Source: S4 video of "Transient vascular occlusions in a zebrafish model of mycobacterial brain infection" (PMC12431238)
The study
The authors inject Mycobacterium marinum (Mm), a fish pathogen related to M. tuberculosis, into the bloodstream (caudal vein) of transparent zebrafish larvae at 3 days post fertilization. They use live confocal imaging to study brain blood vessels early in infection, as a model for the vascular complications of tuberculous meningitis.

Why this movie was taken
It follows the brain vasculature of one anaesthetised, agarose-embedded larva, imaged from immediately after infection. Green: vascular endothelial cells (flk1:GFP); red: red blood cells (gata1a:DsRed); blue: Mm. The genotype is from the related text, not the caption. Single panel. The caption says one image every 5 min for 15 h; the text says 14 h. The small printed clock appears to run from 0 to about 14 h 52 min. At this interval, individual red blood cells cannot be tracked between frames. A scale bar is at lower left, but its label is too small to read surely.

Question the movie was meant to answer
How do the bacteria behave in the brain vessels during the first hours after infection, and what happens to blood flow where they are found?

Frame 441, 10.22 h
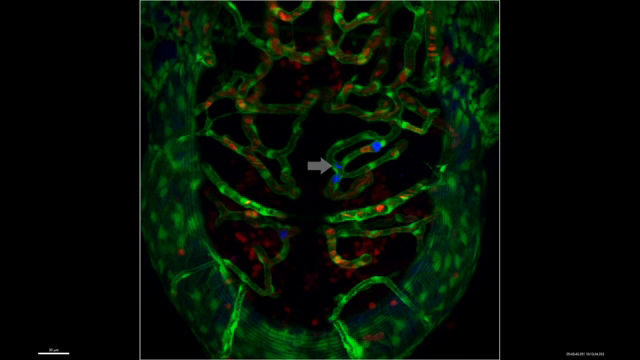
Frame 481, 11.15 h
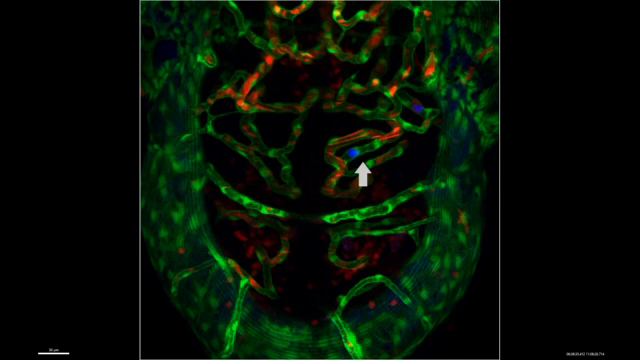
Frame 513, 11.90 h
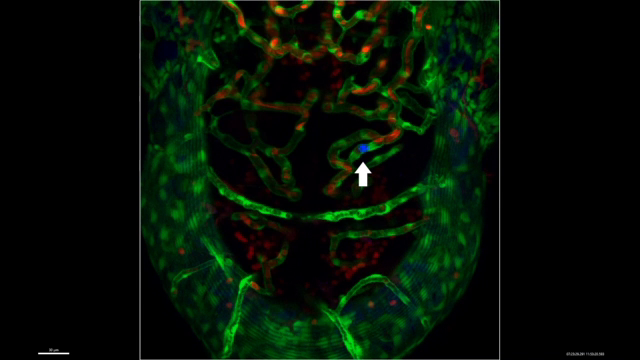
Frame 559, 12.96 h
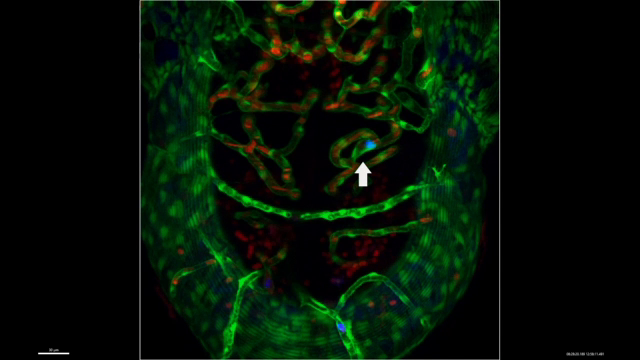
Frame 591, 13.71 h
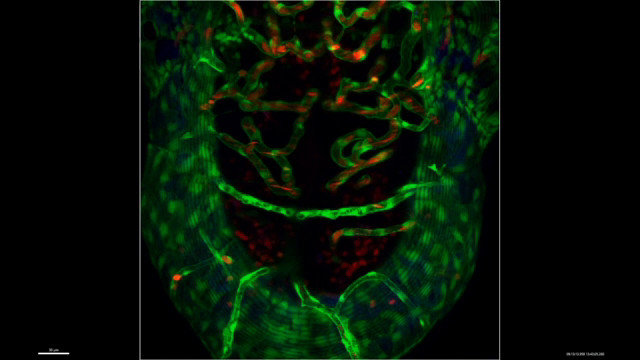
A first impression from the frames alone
Red cells switch between two branches according to which one holds Mm. Seen: when an Mm mass passed along the outer limb (about 10.6-10.8 h), that limb lost DsRed and the inner branch filled. When the next mass lay in the stem (10.97 h), both routes beyond it emptied and red cells gathered behind. When it entered the inner branch (11.04-11.15 h), the outer limb filled with bright DsRed. At 11.57 and 11.71-11.76 h the outer limb was empty with Mm at the fork and refilled once it had gone. Inference: a bacterial clump acts as a moving valve, and flow is rerouted to the parallel branch. Because the two arrangements mirror each other, this is better evidence than a single empty segment. Plasma flow is invisible here, and uneven sharing of red cells at forks is normal, so loss of red cells need not mean zero flow.

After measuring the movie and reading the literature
Bacterial plug empties one branch, spares its twin
In one loop of brain vessels in one infected larva, a lodged mass of bacteria kept its own branch almost empty of red blood cells (51 of 53 time points) while the parallel branch usually stayed filled, but the reverse pattern was seen in only two passes and branches also emptied with no bacteria in sight.

What this movie cannot test comes first: flow itself, uninfected loops of this kind, and other larvae. All counts below are red-cell content in one loop of one larva.

The midbrain loop is fed by a stem that splits into an outer limb and an inner branch, which rejoin, plus a separate third limb. The first reader saw red cells occupy whichever of the first two did not hold a mass of mycobacteria. I removed repeated frames, traced each limb and measured red at every 5 min time point.

Before any mass appeared (84 time points), both limbs carried red independently and neither stayed sparse for more than 3 time points. A mass in the inner branch changed this: its near part was empty in 51 of 53 time points, against 18 of 84 before, and 'inner empty, outer filled' held in 46 of 53, against 16 of 84. Streaks that mark moving cells were often visible in the outer limb. Red elsewhere in the brain did not fall and the walls stayed in view, so focus and global arrest do not explain it.

The reverse is weak. Masses crossed the outer limb twice while the inner branch was open; the outer limb was empty or nearly so and the inner branch full. But the balance already leaned that way at neighbouring time points without a mass, and after 13.9 h the outer limb was empty in 11 of 12 time points with no mass in it.

The shared entrance gives a mixed answer. Five of five stem or fork passages after 10.2 h emptied the outer limb, with red back in at least one limb at the next time point. Yet a mass lodged at the fork at 7.6-8.3 h left red in the outer limb in eight of nine time points, part of it apparently stationary. Both limbs were also empty at ten time points with no mass at the fork or in the outer limb. At 10.59 h the mass sat at the fork and both limbs were empty, a correction to the first reader.

The best explanation is simple plugging: the blocked limb receives no cells and an open one can stay filled. Extra flow in the open limb is not shown, and some blockage must lie out of view. Whether a mass is free bacteria or a loaded phagocyte cannot be told.

Fig 3D of the source paper shows this very loop, including a streaked outer limb beside two plugged ones, and the text calls plugs transient, but the branch contrast is not described. Redistribution to parallel capillaries is known from models, and bead or fungal plugs block zebrafish vessels. This is a new instance of a known kind.

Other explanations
1. Chance or normal alternation at forks. For: 'I empty, O filled' in 16/84 time points before Mm; O empty in 11/12 time points after 13.9 h without Mm. Against: before Mm, I had no sparse run over 2 time points, v about 2 h with Mm. About 5% for the inner-branch half, about 40% for the outer-limb half.
2. Blockage upstream or out of view, or slow flow. For: the whole loop emptied at 7.3-7.4 h with no local Mm; L empty at 11.4-12.7 h; 10/18 both-empty time points lack a mass at the fork or in O. Against: the stem carried red in most time points with Mm in I. About 20% as the main cause.
3. Reverse causation: masses are swept into the limb that has flow and stop when flow fails. For: masses must follow flow. Against: I carried red at 10.92 h, before Mm entered by 11.11 h, then stayed empty. About 10%.
4. Imaging artefact (focus, drift, overlays, repeats). GFP persists, repeats removed, arrow pixels masked; under 3%. Centrelines after frame 570 were held fixed; the empty outer limb there was confirmed by eye.
5. Nature of the plug: a phagocyte carrying Mm rather than free bacteria. The blobs are compact and of steady area (about 70-86 px for 2 h), but there is no leukocyte marker, and the same group reports that only extracellular Mm reach brain microvessels. Cannot tell; the hydraulics are the same.

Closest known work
Nearest: PMC12431238 (source, opened): same loop and movie, transient plugs and regained flow. Left as new: the time-resolved match between Mm position and which limb holds red, in one loop.
PMC8421069 (passages opened): simulations in mouse cortex; occluding one capillary raises flow in parallel vessels. Same principle; fixed occlusion in a model, v a mobile plug and red-cell content only. The predicted rise in the parallel vessel was not seen here.
PMC3419171 (passages opened): zebrafish midbrain; a micro-bead blocks passage of blood cells and the segment is later pruned. Same bed and physical plug; no bacteria, readout is pruning. It also describes low, variable flow in loop segments before pruning, which could bear on the late empty outer limb.
PMC9022829 (passages opened): Cryptococcus masses in zebrafish vessels stop blood cells; more flow in unblocked vessels is inferred. Those masses did not move.
PMC5747476 (passages opened): zebrafish trunk; a red cell that nearly blocks a vessel feeds back on later entry there. Same fork logic, red cells as plugs.
PMC12862661 (passages opened): same group; extracellular Mm attach in brain vessels. Bears on the plug's nature.
Searches in checks did not show a mobile bacterial plug switching red cells between two limbs; PMC1324794, an expected precedent on flow redistribution, was not available.

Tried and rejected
Anticorrelation of the two limbs at baseline: none (rho 0.03), so they do not normally alternate. A rise of red in the spared outer limb: none (p=0.30). 'A mass at the fork empties both limbs' as a general rule: rejected, O empty in 6/14 time points. Third limb as an automatic bypass: not at 11.4-12.7 h, though it filled from 12.73 h when both other limbs were affected. A global flow stop: red area elsewhere was unchanged in the plugged periods. Frame-to-frame correlation of red profiles as a flow measure: noisy (5-95% range -0.36 to 0.71 for O), not relied on. Single-time-point p values were not used as main evidence, because time points within an episode are not independent.

